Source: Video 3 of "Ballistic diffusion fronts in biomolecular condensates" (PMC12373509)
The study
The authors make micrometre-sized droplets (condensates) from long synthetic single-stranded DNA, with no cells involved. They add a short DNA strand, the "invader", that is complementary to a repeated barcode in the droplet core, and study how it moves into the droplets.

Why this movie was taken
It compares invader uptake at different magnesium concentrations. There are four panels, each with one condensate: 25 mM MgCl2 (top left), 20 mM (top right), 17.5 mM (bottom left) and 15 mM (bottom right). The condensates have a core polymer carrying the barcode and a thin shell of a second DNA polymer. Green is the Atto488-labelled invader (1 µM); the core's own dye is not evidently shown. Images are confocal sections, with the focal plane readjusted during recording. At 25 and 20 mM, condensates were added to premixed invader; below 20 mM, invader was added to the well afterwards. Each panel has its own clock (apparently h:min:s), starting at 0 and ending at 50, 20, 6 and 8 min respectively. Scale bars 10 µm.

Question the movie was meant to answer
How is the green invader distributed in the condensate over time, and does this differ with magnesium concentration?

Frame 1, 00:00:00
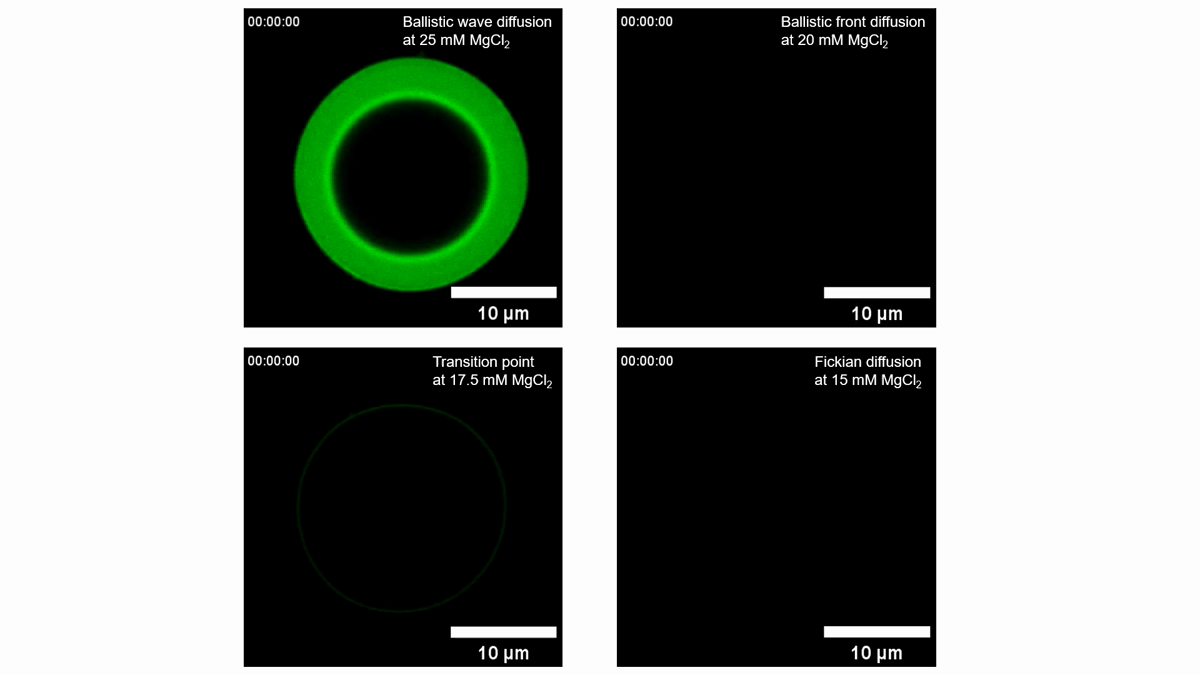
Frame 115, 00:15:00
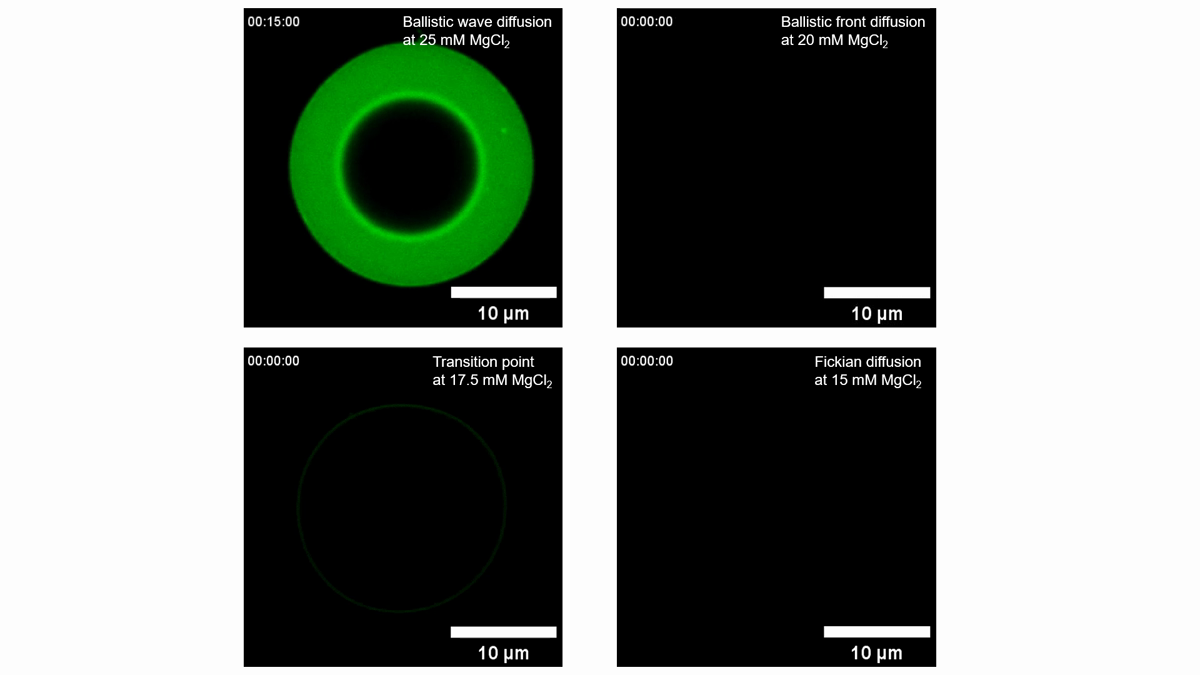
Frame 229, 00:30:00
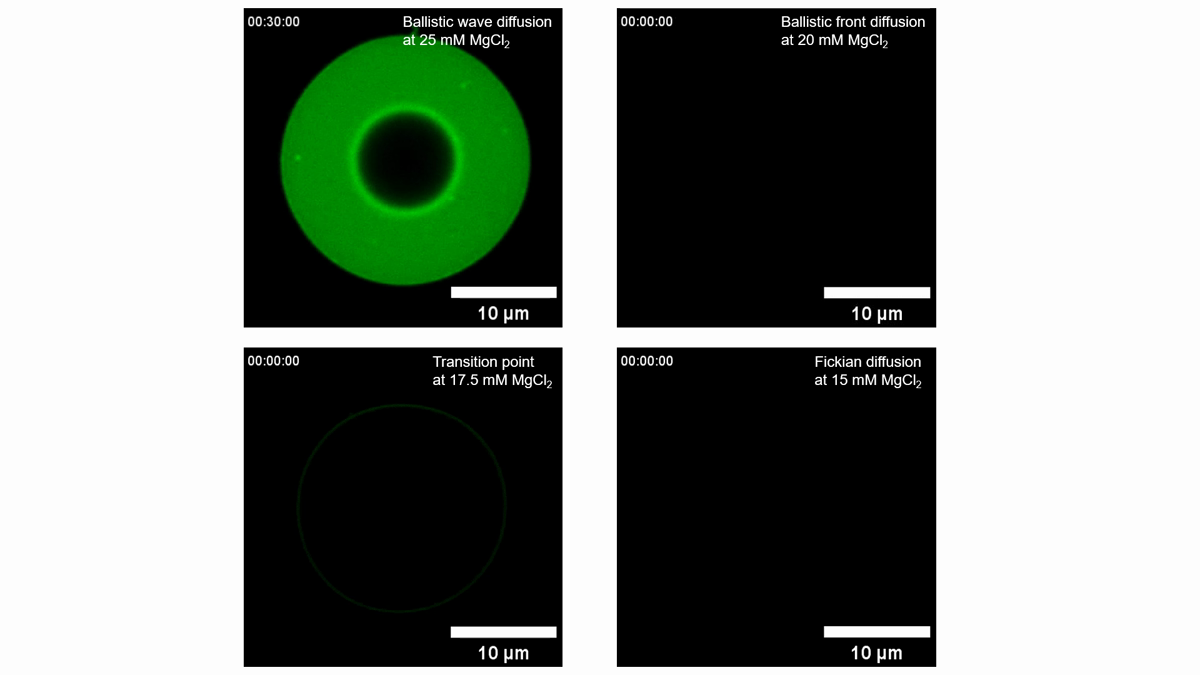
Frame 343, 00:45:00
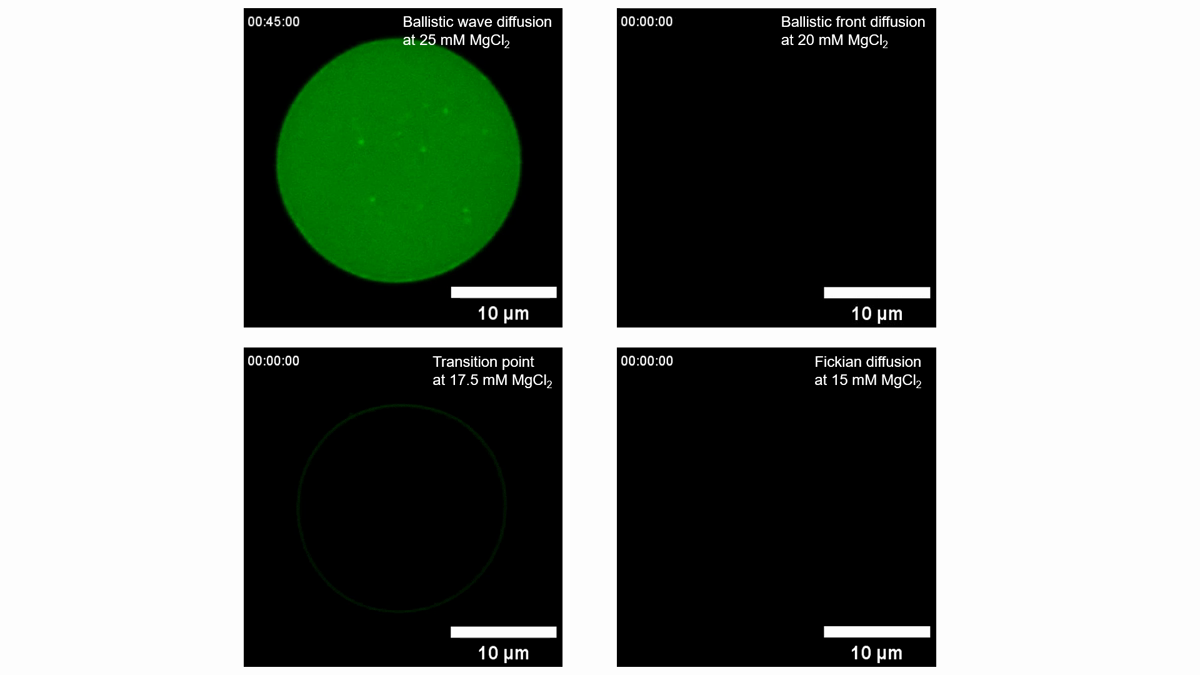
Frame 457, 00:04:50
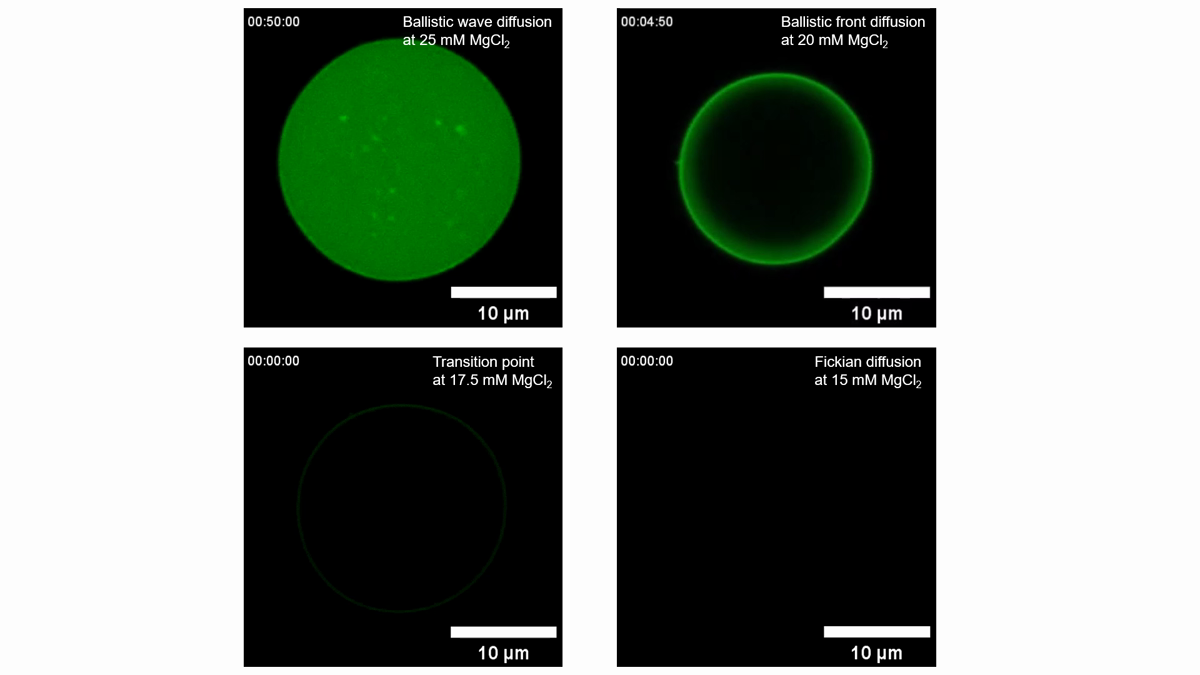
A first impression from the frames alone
The form of invader entry changes in kind with Mg2+: peaked wave, flat-topped front, blurred front, broad gradient. Seen: 25 mM shows a peak at the boundary of an empty core; 20 mM a flat plateau with a distinct edge and almost no peak; 17.5 mM a broader edge over a weakly labelled core; 15 mM a smooth gradient with no front. Inference: as the network loosens, strands probably travel farther before capture, so penetration depth grows relative to droplet size. The gradual broadening suggests a continuous change in the balance of transport and capture more than separate transport mechanisms. One droplet per condition and different invader delivery limit this.

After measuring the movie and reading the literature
Lower magnesium blurs DNA strand entry into droplets
In four DNA droplets, one at each magnesium level, a short DNA strand enters as a sharp bright ring at the highest level and with a progressively wider edge over an already labelled centre at lower levels, which is the result the source paper itself reports.

What could not be tested comes first. The movie has one droplet at each of four magnesium levels, and invader was premixed at 20 mM and above but spot-added below. Cause is therefore inferred, and nothing here speaks to variation among droplets.

What is seen: the droplets are dense tangles of long single-stranded DNA, and the green invader binds a barcode repeated along them. In 4 of 4 droplets the form of entry follows the order the first reader described. The boundary is 0.7-1.0 um wide at 25 mM, 1.1-1.3 um at 20, 2.6 narrowing to 1.4 um at 17.5, and 5.3 narrowing to 2.7 um at 15. The centre holds 0-4, 19-34, 15-43 and 34-70% of the peak signal. These values come from separate sectors of each droplet, so an off-centre hole does not explain them. Only 25 mM keeps a peak, 1.18-1.31 times the plateau.

Some measurements go against the description. Late in filling, the 15 mM droplet shows a plateau around a shrinking dim centre. The 20 mM centre is already labelled. The late 17.5 mM edge nearly matches 20 mM. Video 4, a membraneless droplet at 50 mM, is nearly flat-topped, so low magnesium is not required for that form; peaks recur in 2 of 3 other movies.

The best explanation is the authors': less magnesium frees and swells the chains beforehand, leaving less for the invader to loosen. The reader's idea of deeper travel before capture fits in order, with capture lengths of 1.0, 1.5 and 3.0 um. Yet at 15 mM, using the paper's binding constant, that length needs diffusion faster than measured in invaded droplets. Slower binding, or movement of the labelled chains themselves, may contribute; neither is shown. Whether the change is truly continuous is open: one model spans it, but chain mobility jumps below 20 mM.

A further caution concerns speed. Filling at 15 mM took 143 s, compatible with supply from outside, but the estimate spans 59-366 s and decides little. The formula is already known for condensates.

The source paper reports the sequence in its text, Fig. 4d, simulations and panel titles. The general link between steep, uptake-dependent diffusion and sharp fronts is old. The observation is real and already published; only the numbers and cautions are added.

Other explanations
1. Delivery (premixed at 20 mM and above, spot-added below). For: the switch lies where edges widen most. Against: differences also exist within each method, 25 versus 20 and 17.5 versus 15 mM (1 droplet each). Not separable by any test available. Sole cause 5%; shapes the kinetics at 17.5 and 15 mM about 60%.
2. Bound strands carried by mobile chains. For: FRAP shows mobile chains at 17.5 and 15 mM, the paper's model sets chain diffusion to zero, and free-strand travel alone needs implausible diffusion at 15 mM. Against: at 17.5 mM the fit needs 0.1 um2/s against about 0.009-0.04 estimated from FRAP; at 15 mM it fits worse (rms 0.061 against 0.042), even at the grid limit of 0.25 um2/s; at 17.5 mM the two tie (0.087, 0.088). Main cause 20%, contributor 50%.
3. Optics or focus. Against: at 25 mM, holes over 4 um in radius read 0-3 grey levels; at 20 mM, holes of 6.2-3.6 um read 28-47. For: black-level clipping at 25 mM is not excluded. 5%.
4. Off-centre averaging: tested and rejected, sector widths match.
5. Chance droplet variation: no replicate to test; final radii are similar (11.4-12.8 um). 5%.

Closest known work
Nearest: PMC12373509 (source; opened): same movie, sequence and explanation. Left as new: only the numbers for edge width and core fraction, and the caveats.
PMC5312762 (Peterlin 1977; opened): sharp constant-speed fronts arise from a diffusion coefficient rising steeply with concentration. Same: one equation covers sharp and ordinary entry. Different: solvents in glassy polymer, no binding, no peak.
PMC11424094 (eLife 2024; opened): gives the same dilute-supply timescale, c_den R^2/(3 c_dil D_dil), for condensate exchange. So the supply caveat is a known idea; only its application to this case is new. No binding front there.
PMC4335178 (abstract only): fixed versus mobile calcium-binding sites, an analogy for rival 2.
PMC13645380 (abstract only): rate limits of condensate exchange.

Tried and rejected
Linear versus square-root uptake: not separable at 20, 17.5 or 15 mM, with square root slightly better each time. Chain mobility as sole cause: not preferred. Free-strand travel as sole cause at 15 mM: implied diffusion too fast. Saturation as the cause of flat tops: rejected. Off-centre averaging as the cause of width: rejected. Supply limitation: compatible but not discriminating. My fit ignores swelling, fixes the radius, and drops the outer 1.5 um; lengths are rough. Edge widths after the core filled are meaningless and ignored.

